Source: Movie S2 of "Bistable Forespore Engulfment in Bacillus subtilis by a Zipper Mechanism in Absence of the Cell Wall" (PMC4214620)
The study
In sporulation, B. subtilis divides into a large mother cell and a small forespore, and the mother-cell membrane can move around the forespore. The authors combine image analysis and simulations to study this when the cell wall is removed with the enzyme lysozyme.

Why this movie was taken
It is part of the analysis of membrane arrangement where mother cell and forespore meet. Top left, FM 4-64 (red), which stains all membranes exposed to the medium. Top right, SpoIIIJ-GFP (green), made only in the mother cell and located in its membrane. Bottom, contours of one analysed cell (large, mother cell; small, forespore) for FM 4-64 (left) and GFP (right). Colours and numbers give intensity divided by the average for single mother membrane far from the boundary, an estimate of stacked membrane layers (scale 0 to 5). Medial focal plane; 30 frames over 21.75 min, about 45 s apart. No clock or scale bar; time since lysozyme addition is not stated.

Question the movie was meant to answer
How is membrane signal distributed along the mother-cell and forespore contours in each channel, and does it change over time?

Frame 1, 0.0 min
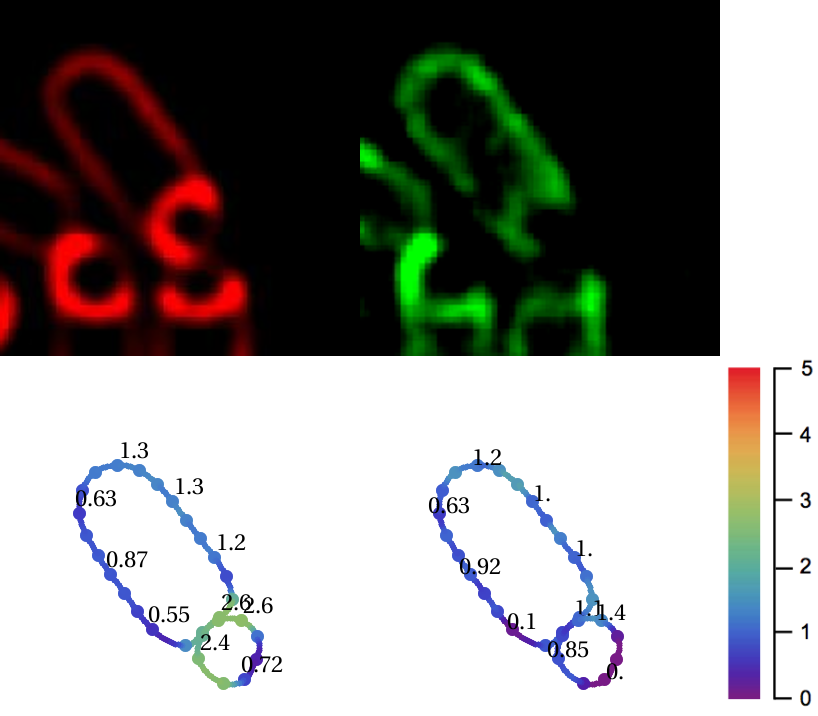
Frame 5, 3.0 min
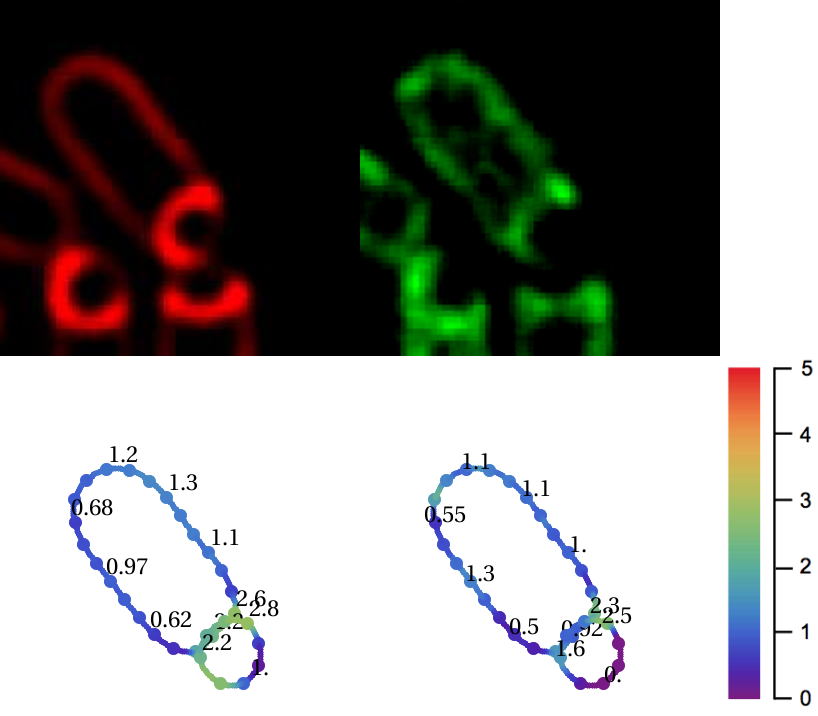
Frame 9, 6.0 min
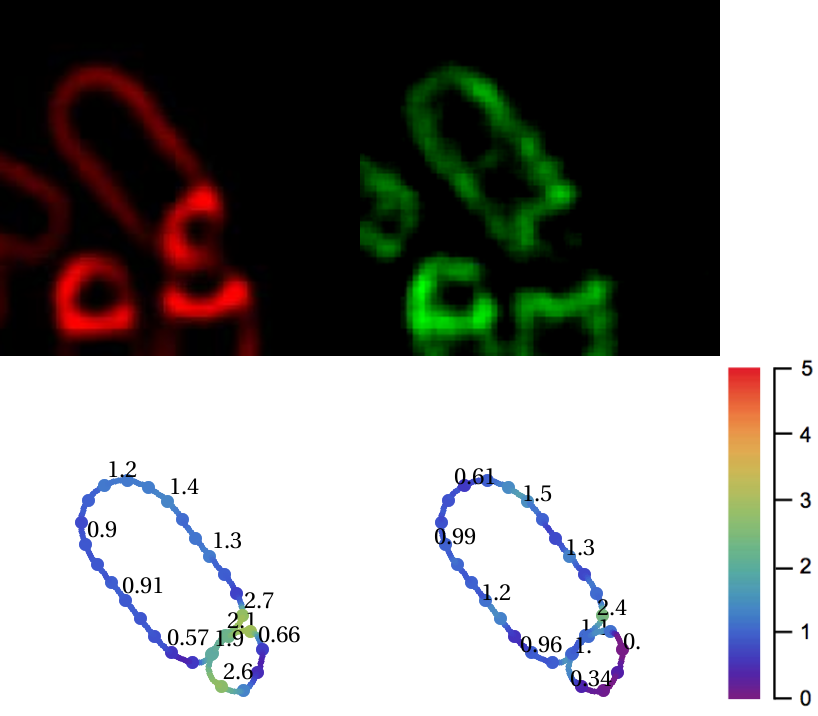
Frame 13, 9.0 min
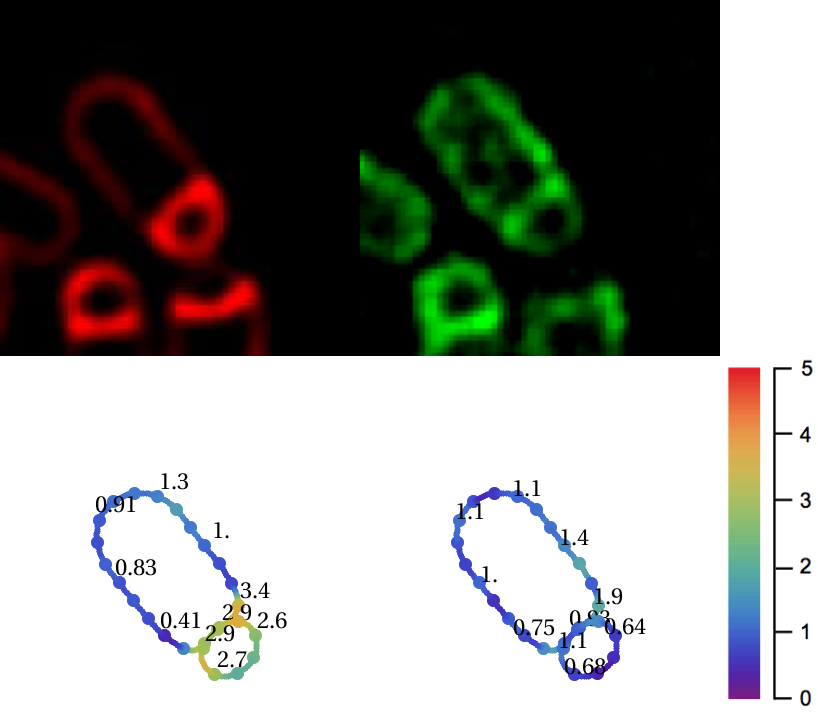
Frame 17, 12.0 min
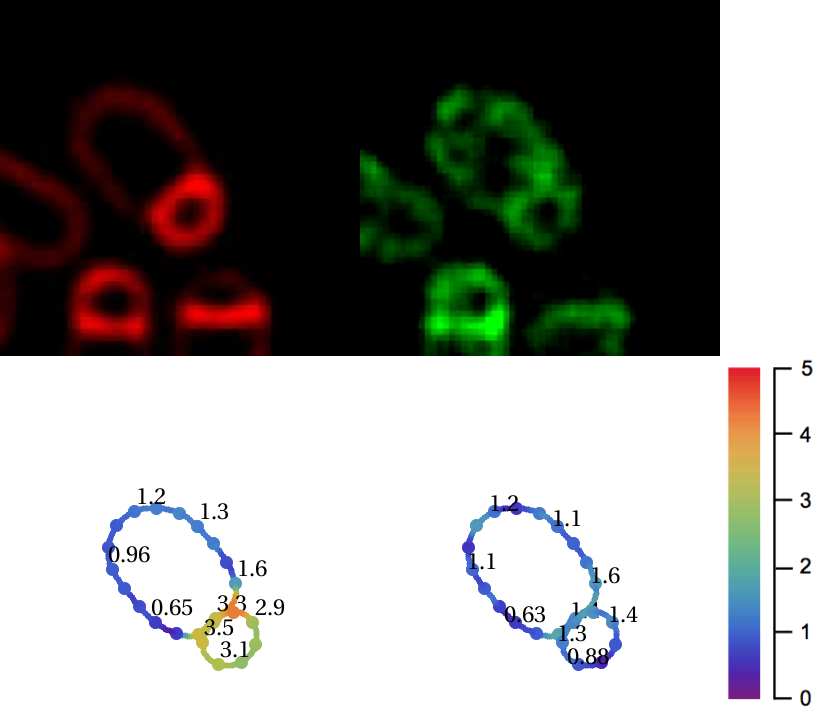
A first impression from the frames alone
An engulfing arm retracts, re-extends and the ring closes within about three minutes. In the frames the cup shrinks between 3.8 and 5.2 min: FM 4-64 on one arm falls from about 2.6 to 1.0 and SpoIIIJ-GFP there falls to 0. The arm returns at 6.0 min and FM 4-64 surrounds the forespore by 7.5-8.2 min. Other work proposes SpoIIQ-SpoIIIAH as a ratchet against backsliding. Backsliding immediately before success suggests (inference) that edge bonds are few or reversible until a barrier such as residual wall gives way.

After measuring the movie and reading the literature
Engulfing arm slips back, then closes as cell shrinks
While its wall is being digested, one arm of the membrane cup that a bacterial mother cell wraps around its developing spore slides back for about a minute, then re-advances and closes as the whole cell abruptly shrinks.

Tests that failed or could not be run come first. Whole-cell swelling, which I first favoured as the cause, is not seen in the main cell: from frame 1 to 8 its end-to-end length stays at 221-225 px and its width at 81-83 px, although the mother part lengthens from 166 to 179 px. The lumen gain is the septum moving outward. Tension, zipper bonds and residual wall cannot be tested, and a tilt needs z-stacks.

What is seen is sound. The cup covers about 245 degrees of the forespore; its lower arm then goes from 147 to 138 to 81 degrees by 5.25 min and back to 126 at 6.0 min, with SpoIIIJ-GFP lost and regained on the same arm. The other arm does not advance, so the cup did not rotate. Neighbours stay in focus. In the interval when the arm returns, the whole sporangium begins to shrink, 224 to 210 and then 189 px.

In Movie S1, two of five closing cells also lost part of the cup before closing, so the count is three of six with the main cell. Shrinkage came before or with closure in six of six, two partly judged by eye. It is not sufficient: one S1 cell shrank and never closed, another closed about six frames after collapse began, and a third advanced partly while its lumen grew. Frame-to-frame lumen and cup changes are only weakly or inconsistently related across eight cells (-0.66 to +0.27). Without sucrose (S4), two of two wrapped cells retracted and neither closed again, with partial rebounds.

The first reader's idea, few or reversible bonds until residual wall yields, is compatible: the constant envelope fits a remaining wall. But no bond was observed, so it is 'partly supported'. My reading is an outward septal push within the envelope, then volume loss that lets the cup advance; the first half is about 45% likely, the second about 75%.

The paper already plots the core. Fig 2D, six engulfing cells, dips from about 75% to 62% before volume loss and then reaches about 95%; Fig 2A shows the volume loss, Fig S9 one cell bursting at its onset, Fig 7 retraction without sucrose. The passages read do not discuss the dip. The nearest opened paper is therefore the source itself; the 2006 study could not be opened. What remains is small: single-cell, one-armed, recoverable retraction in three of six closing cells, and in one cell an outward-moving septum at constant outer size. Z-stacks with wall and zipper labels would test it.

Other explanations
1) Few or reversible edge bonds until residual wall yields (first reader). For: the arm moves back, and the constant envelope in f1-f8 fits a residual wall. Against: bonds not imaged; strong bonds under a changing load would look the same; Fig 6D shows fewer cells engulf with less SpoIIQ, not that bonds release in one cell. About 25%, and it can act together with the best explanation.
2) Osmotic swelling of the whole mother pulls the cup back (my earlier leading reading). For: Fig 7, S4 left cell, bottom-left S1 cell. Against: main cell envelope does not grow. About 15% for this cell.
3) Tilt out of the medial plane. For: one arm, one plane, deepest in one frame. Against: focus, two channels, decline over three frames, constant end-to-end length, two S1 cells, Fig 2D. About 10%; needs z-stacks, not available.
4) Cup rotation, as reported under cephalexin. Against: upper arm does not advance. Under 5%.
5) Contour or normalisation artefact. Against: fresh fits on raw panels; the f8 dip holds at three thresholds. Under 3%.
6) Random fluctuation. Against: 3 of 6 closers; but 3 of 6 lack it. About 5%.

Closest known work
Nearest: PMC4214620 (source, opened). Same: Fig 2D already plots the average retraction before closure, Fig 2A and S9 the volume loss, Fig 7 the retraction. Left as new: in single cells, one arm alone retracts and recovers, and in the main cell the septum moves out inside a constant envelope first.
PMC5158138 (opened): proposed Brownian ratchet against backward movement; one-sided retraction with cephalexin, read as cup rotation. Differs: wall intact, other arm advances, no recovery and closure in the passages read.
PMC12720343 (opened): ratchet model; direct SpoIIQ-SpoIIIAH interaction dispensable in intact cells. Differs: no wall-less retraction in the passages read.
PMC9600426 (opened): ratchet promotes migration; no retraction found in the passages read.
PMC3266857 (2006 study that produced the raw movies): could not be opened, may describe this.
PMC2991294, PMC13061334: found in search, not opened; leads only.

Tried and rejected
Whole-cell swelling as the cause in the main cell: tested with end-to-end length and width and not supported. Lumen area as a swelling measure: confounded by septum position. First ring tracker lost the forespore after f22; first lumen threshold leaked; first S1/S4 seeds misplaced, redone. Cup angles are unreliable for bottom-left f11-f19 (fits give 188-236 deg, flat by eye) and for the small lower S1 cell (noisy 192-272). Rotation, focus and contour error not supported. Not runnable: z-tilt, zipper and wall labels, tension. S3 is a simulation and was not opened.

